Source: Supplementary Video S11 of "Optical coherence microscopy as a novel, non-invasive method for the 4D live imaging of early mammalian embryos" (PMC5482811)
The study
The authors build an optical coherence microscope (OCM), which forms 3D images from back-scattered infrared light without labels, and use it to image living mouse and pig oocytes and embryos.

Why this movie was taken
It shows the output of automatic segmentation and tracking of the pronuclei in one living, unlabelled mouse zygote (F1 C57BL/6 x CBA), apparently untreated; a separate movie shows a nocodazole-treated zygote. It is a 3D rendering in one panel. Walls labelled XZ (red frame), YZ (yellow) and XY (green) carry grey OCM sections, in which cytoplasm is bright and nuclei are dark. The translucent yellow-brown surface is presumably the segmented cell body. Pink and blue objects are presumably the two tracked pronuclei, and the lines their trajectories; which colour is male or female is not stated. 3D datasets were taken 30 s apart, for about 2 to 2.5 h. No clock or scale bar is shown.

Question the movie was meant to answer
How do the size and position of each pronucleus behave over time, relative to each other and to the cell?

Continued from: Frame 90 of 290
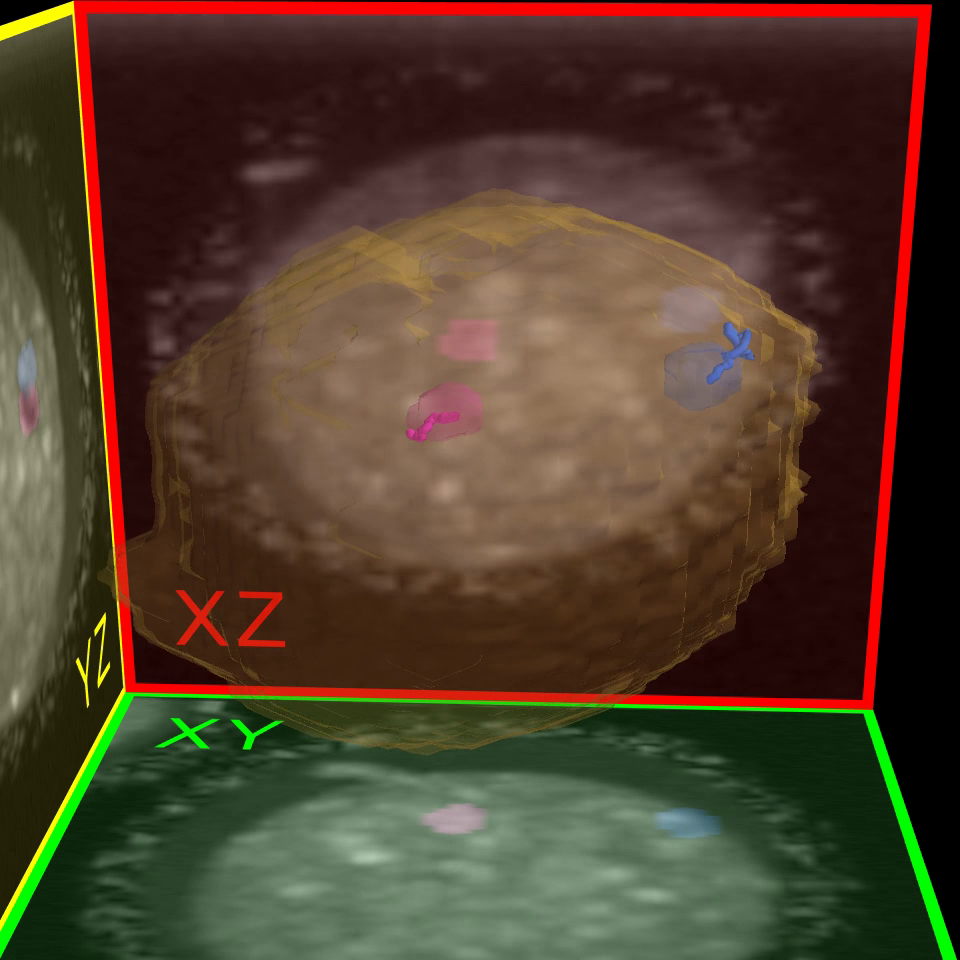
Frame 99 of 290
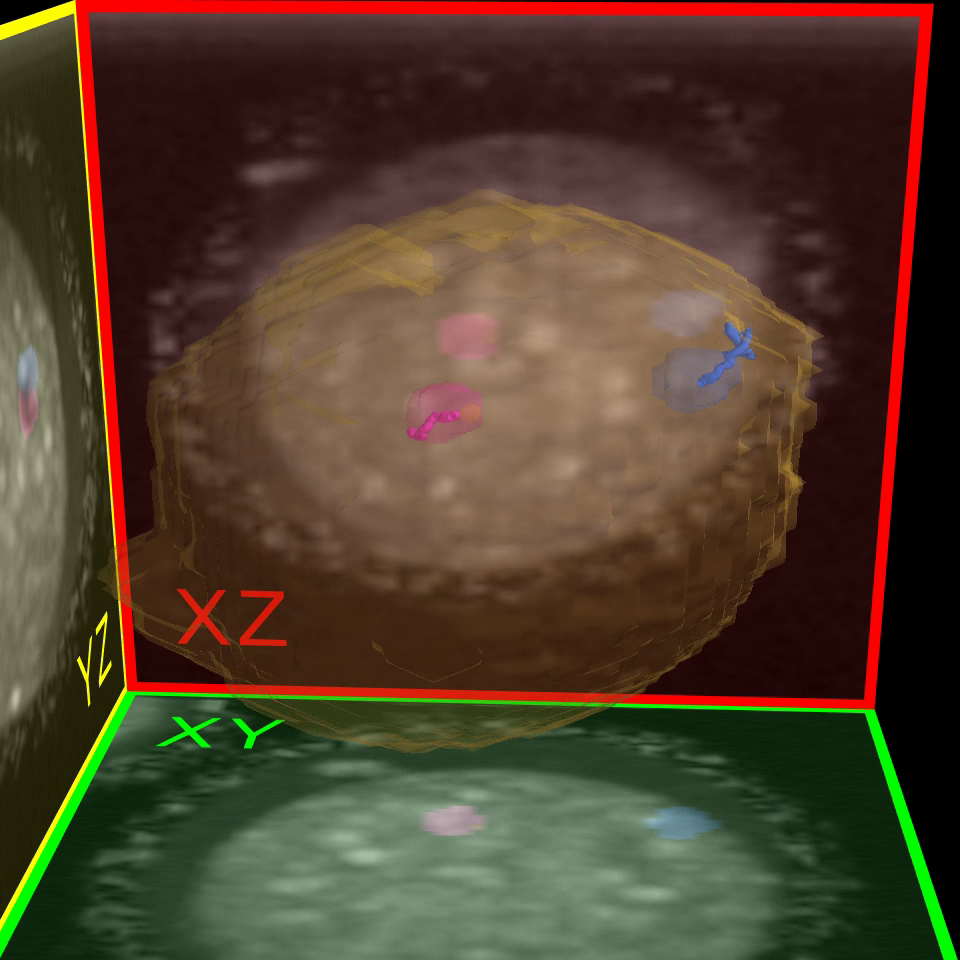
The pronucleus nearer the cortex probably stays intact and may have continued inward a little, but these 4.5 min add only weak evidence for migration. Its tracked volume is partly lost for about two minutes and is restored by the end, while the segmented cell surface folds around it and then clears. A nucleus could not lose and regain its contents that fast. As in the earlier collapse, the software probably counts this weakly scattering nucleus as outside the cell, which suggests that it still lies close to the cell edge.

After recovery, its partner-facing edge lies farther inward in the 3D view, XZ and XY, and its path is slightly longer in the same direction. Its cortical edge has not followed, so fuller detection or slow swelling could explain the shift as well as transport.

The inner pronucleus keeps its size and place, so its possible approach has not continued. Any narrowing of the gap here comes from the cortical one.

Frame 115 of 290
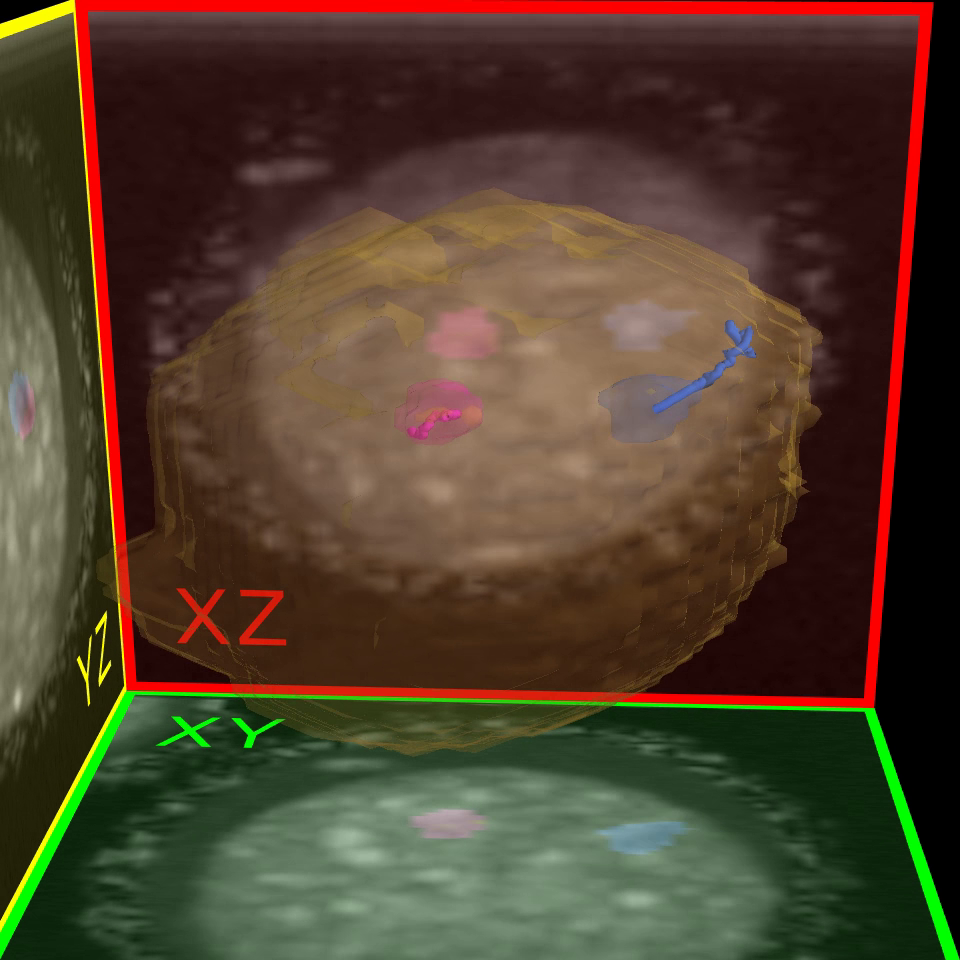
The male pronucleus is now clearly launched inward, which turns my tentative reading at frame 99 into real migration. Over about 8 min it first extends toward its partner, with one brief partial loss of detected volume, then becomes elongated, and finally its cortical end draws in. Both ends advance, so swelling alone cannot explain the shift, and its path grows as a nearly straight line. In YZ the two pronuclei go from stacked to overlapping, so it has also approached its partner's level.

In the companion sections of the same zygote, the dark nucleus moves at about 1 µm/min, faster than before. A grey wedge open to the cell edge trails behind it, either an indentation of the surface or organelle-poor cytoplasm from the fertilisation cone. The stretched shape is therefore probably this wedge counted as nucleus. In other mouse zygotes the male detaches and speeds up when actin nucleators, contracting with the cone, gather directly behind it (PMC7864974). The place and timing here fit that, since the last trace of the cone disappears during this run, but no actin is visible and dynein could contribute.

The inner pronucleus moves only about 1.5 µm, mostly deeper into the cell, so its partner closes most of the gap, and whole-cell drift is unlikely.

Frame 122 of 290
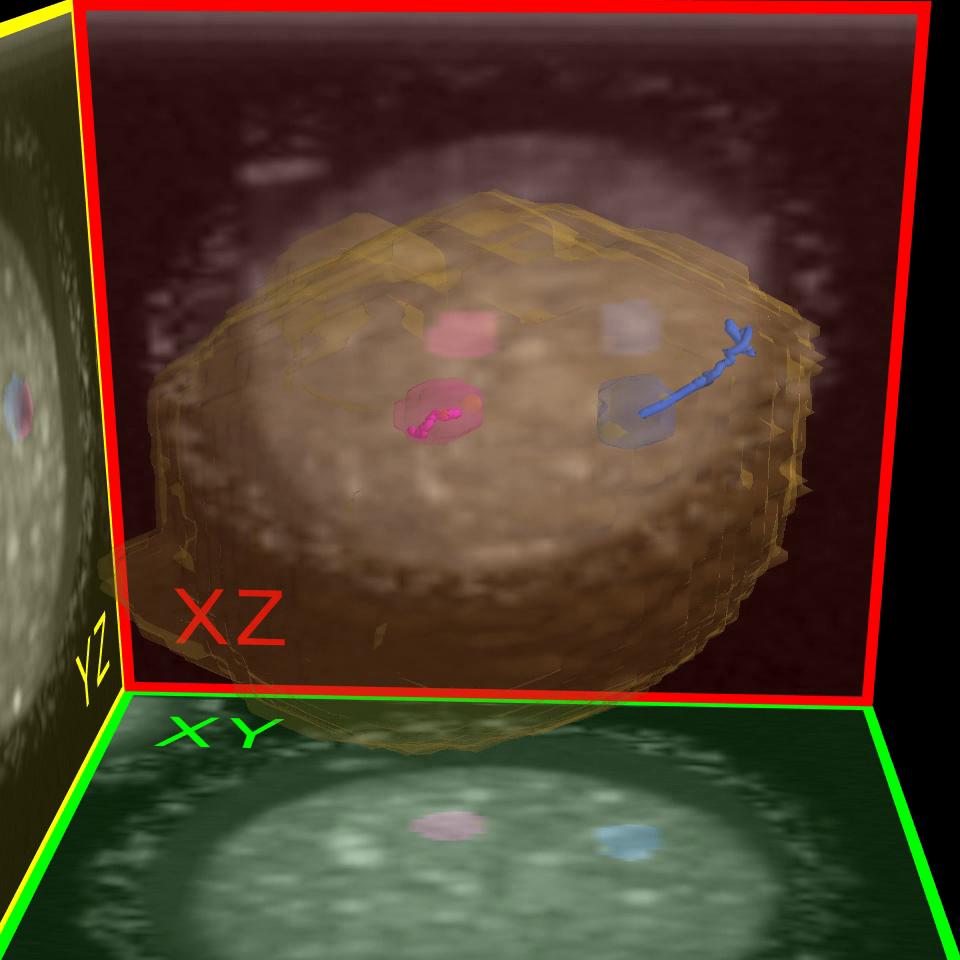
The male pronucleus rounds up and its run comes to an end over these roughly 3.5 min. Its cortical tail disappears within the first two minutes, after which it changes little. In the companion sections the nucleus still advances a little for the first minute or two and then nearly stops, while the grey wedge behind it closes and scattering cytoplasm fills in between nucleus and cell edge. It is now fully enclosed, a body about 11 µm across. The tail was therefore most likely that wedge, whether a surface indentation or organelle-poor cone cytoplasm, rather than stretched nuclear envelope. The advance over the whole run is real, because the dark nucleus itself covered about 11 µm between frame 99 and about two minutes into this interval.

The stop comes once the nucleus has left the cortical zone. That is what a push confined to the cortex would give, although loss of a pulling attachment could do the same. The leading face is flat, so clipping by the tracker is possible. The inner pronucleus keeps its size and drifts about 1 µm deeper, and a clear cytoplasmic gap still separates the two.

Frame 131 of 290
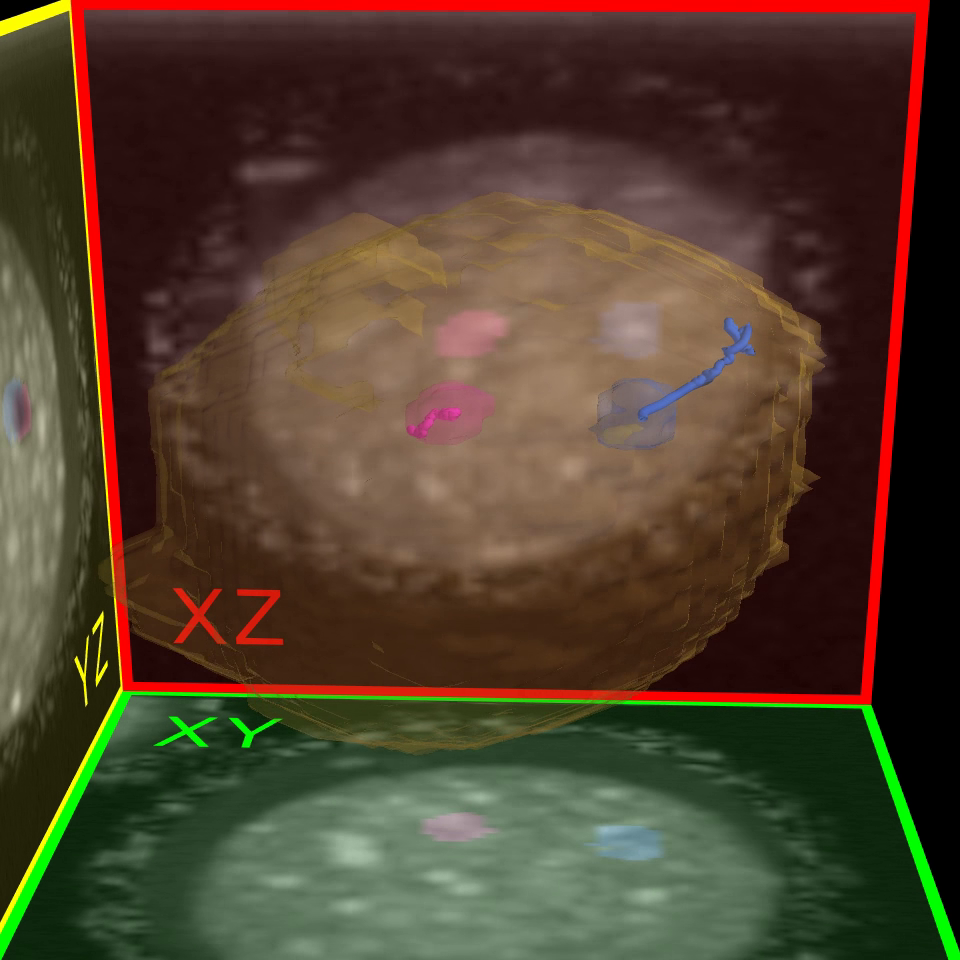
The male pronucleus remains almost stalled over these roughly 4.5 min, while the inner one makes a small shift toward it. The male keeps its place to within about 1 µm, and its size and rounded form, and its path does not lengthen, so the pause after its run is real rather than a product of losing its tail. Its inward travel is therefore not one continuous movement: a fast phase near the cortex has given way to near rest deeper in the cell.

The inner pronucleus's outline shifts abruptly within about a minute, midway through, and then holds. Both its near and far edges move by the same amount, so swelling cannot explain it, but that amount is a single sampling step of the dataset. In the companion sections the nucleus drifts smoothly, about 1 µm toward its partner and slightly less away from the cell surface. The sudden step is thus a digitised version of slow movement. Its path gains almost no length in this view, as it partly retraces ground already covered and partly runs along the line of sight. Local cytoplasmic jostling could do this as well as directed pull. The gap narrows slightly but remains wide.

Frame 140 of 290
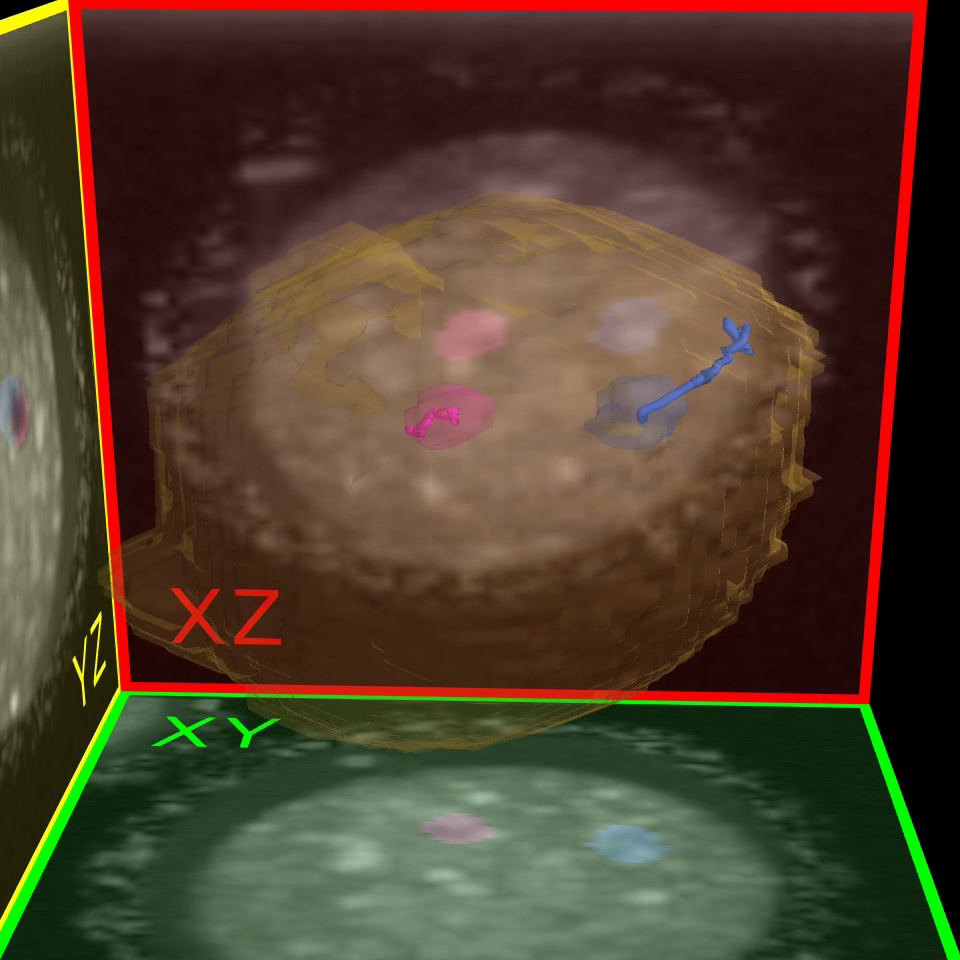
The formerly cortical pronucleus remains paused for another 4.5 min, so its stall now spans more than 10 min. It widens by roughly a quarter while its path stays the same length: first the side facing its partner extends slightly, then, in the last minute or so, the cortical side does. Spreading in both directions about a fixed centre is not transport.

Swelling by nuclear import should be slower and smoother, and the new edges are thin and uneven in the 3D view, XZ and XY. More likely, the tracker is now including boundary zones that it had clipped. That supports my suspicion at frame 122 about the flat leading face, but since both sides grow, little hidden advance is revealed.

The inner pronucleus keeps its size and the position it took after its small step, so that shift has persisted rather than flickered back. The gap narrows slightly at the outlines only; the two centres come no closer.

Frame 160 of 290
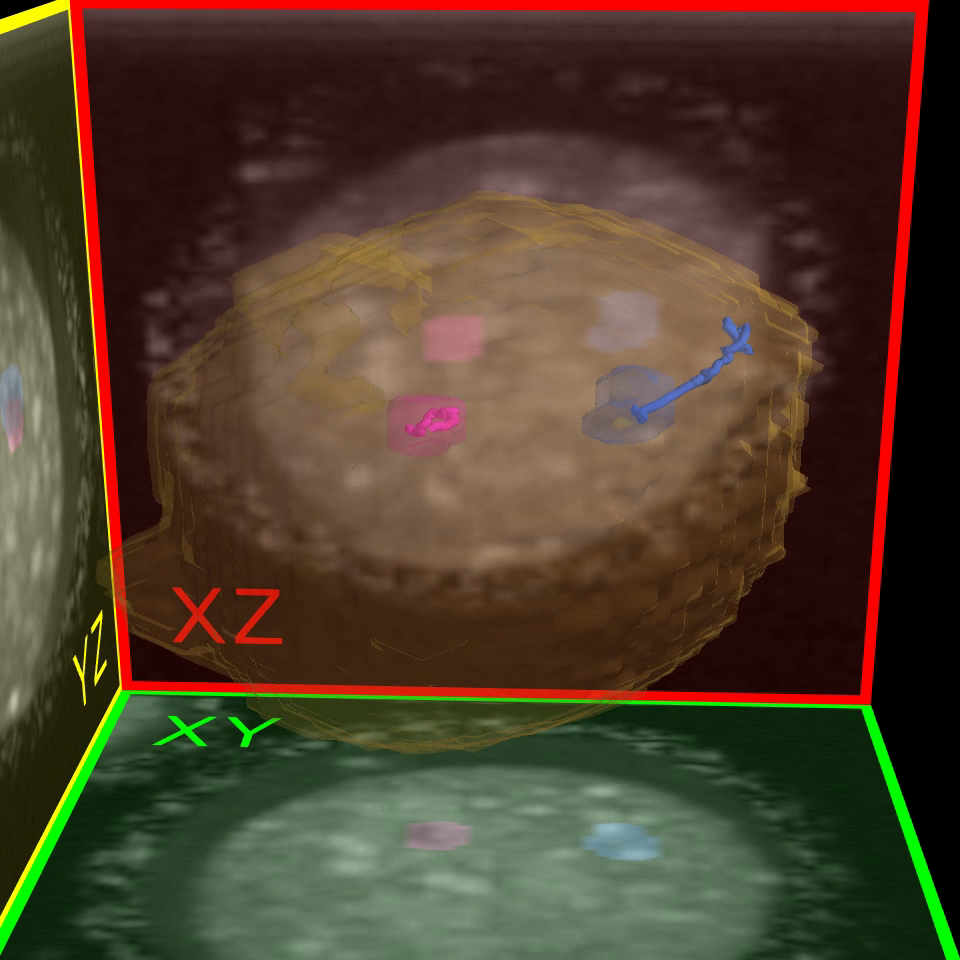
The inner, female pronucleus moves away from its partner over these 10 min while also going deeper into the cell. Both its near and far edges shift by similar amounts in the 3D view, XZ and XY, and its path closes into a loop. In the companion sections, with their scale bar, the nucleus moves about 3 µm sideways, away from the male, and about as far away from the nearby cell surface, along the line of sight here. This more than undoes the small approach I described as persistent at frame 140. It suggests that the female is not simply pulled toward its partner: a force drawing it toward the cell interior plus local jostling would fit. The centre-to-centre distance rises from about 28 to 31 µm.

The male pronucleus remains almost stalled: its path gains only a tiny hook, and its partner-facing edge ends where it began. Its outline becomes taller and blocky, then loses a corner, a change in detection, since the dark nucleus itself grows only a few per cent. In YZ the two separate from side by side toward stacked, so their levels also begin to diverge slightly. The cell outline stays put, arguing against whole-cell drift.

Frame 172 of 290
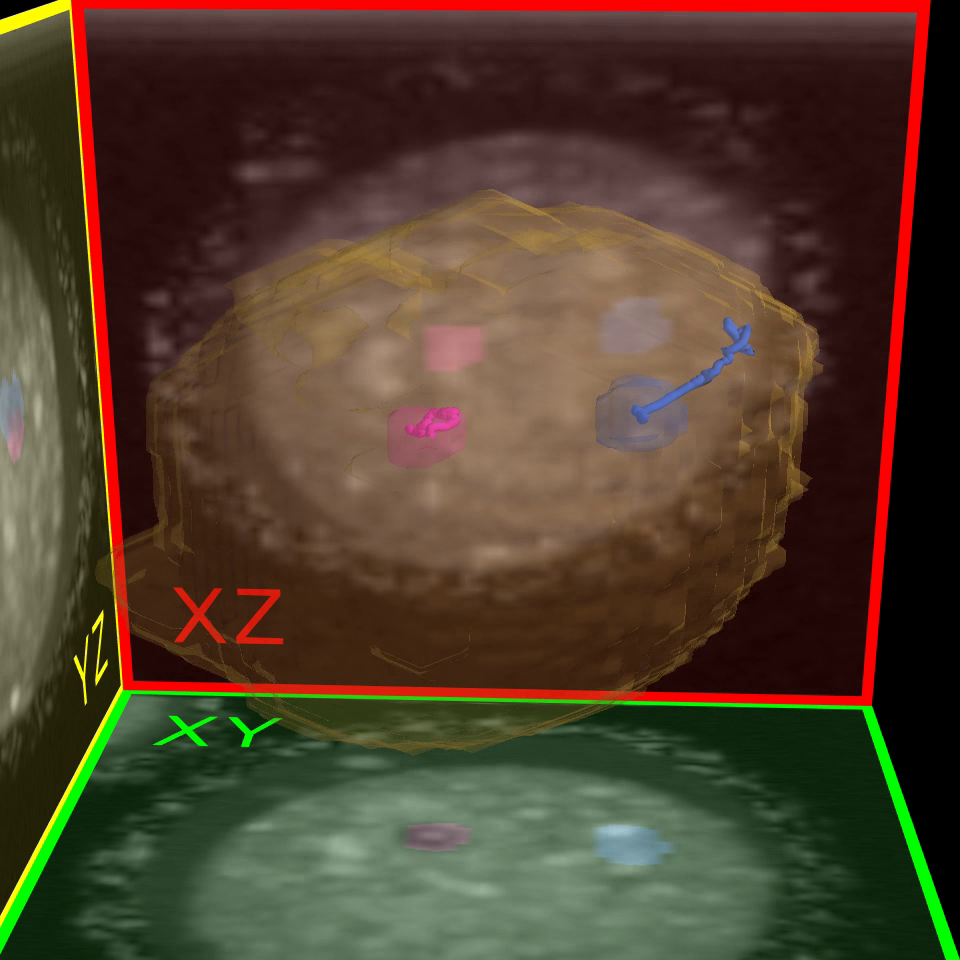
Both pronuclei shift slightly toward the cell's middle depth during these 6 min, while convergence on each other does not resume. The inner one moves gradually: in the 3D view, XZ and YZ its upper and lower edges shift together while its width and sideways position hold, so swelling does not explain it. By the companion's scale bar this is a little under 2 µm. The male pronucleus shifts the same way by a slightly smaller amount, and the cell outline stays put, arguing against whole-cell drift. A shared cytoplasmic flow or centring forces on each nucleus could do this; the movie cannot separate them.

The male pronucleus also sits about 1 µm back toward the cortex. Its partner-facing lip vanishes within the first minute, its cortical edge then extends over the next, and both hold as its notch fills. That stepwise change looks more like corrected detection than transport. It now appears rounder, supporting the earlier view that its blocky shape was a segmentation fault.

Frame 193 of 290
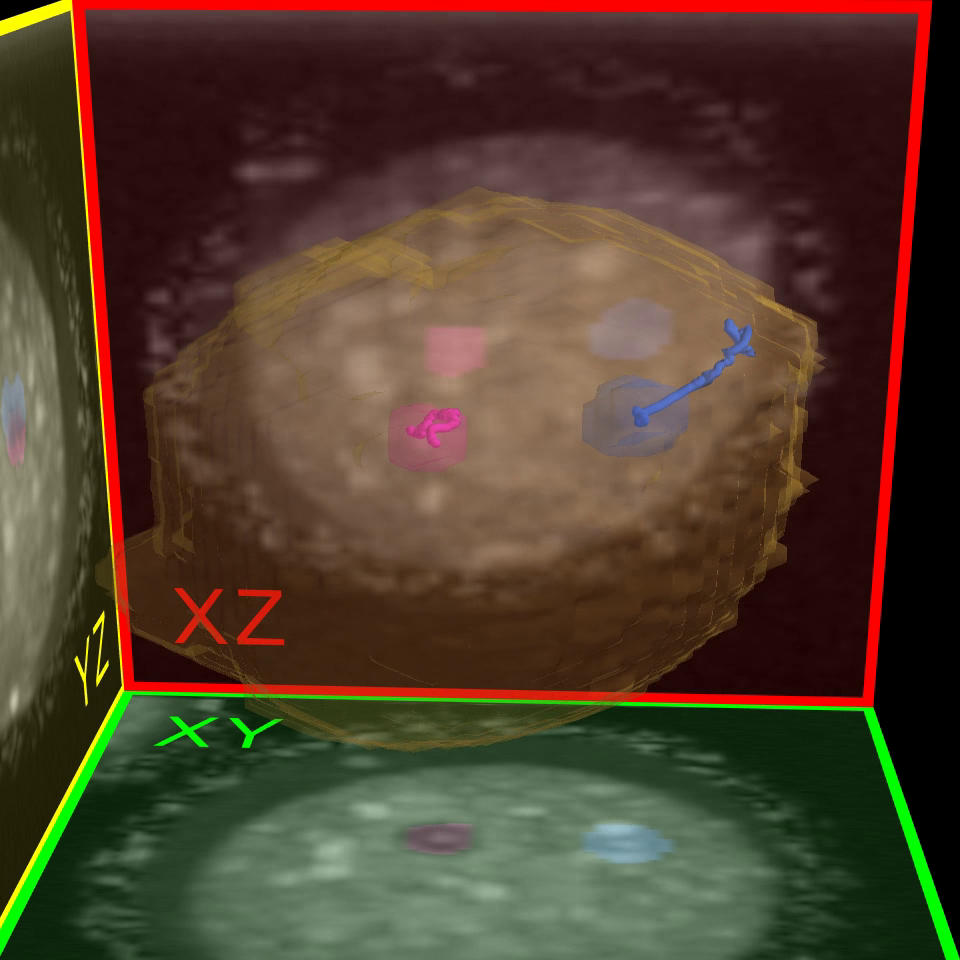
The male pronucleus stays parked over these 10 min while it keeps swelling. A small bump appears on its partner-facing side after about 3 min, broadens within the next 2 min and then persists. Its cortical edge holds and its path gains almost nothing, so this is not renewed travel. The tracked width grows by roughly 15%, but its sudden start shows that the tracker also regained nuclear space. The dark nucleus in the companion sections of the same zygote grows smoothly, from about 12.5 to 13.2 µm across, the steady pace expected of nuclear import. It is now clearly the larger of the two, since the female grows from about 10.8 to 11.3 µm. A larger male pronucleus is usual in mouse.

The inner pronucleus adds a short path branch toward the cell's middle depth, continuing the earlier direction, and its sideways position holds. The nucleus itself shifts only about 1 µm, so the branch may partly reflect uneven expansion of the outline. Granules rearrange around both nuclei, so cytoplasmic movement alone is not carrying them together.

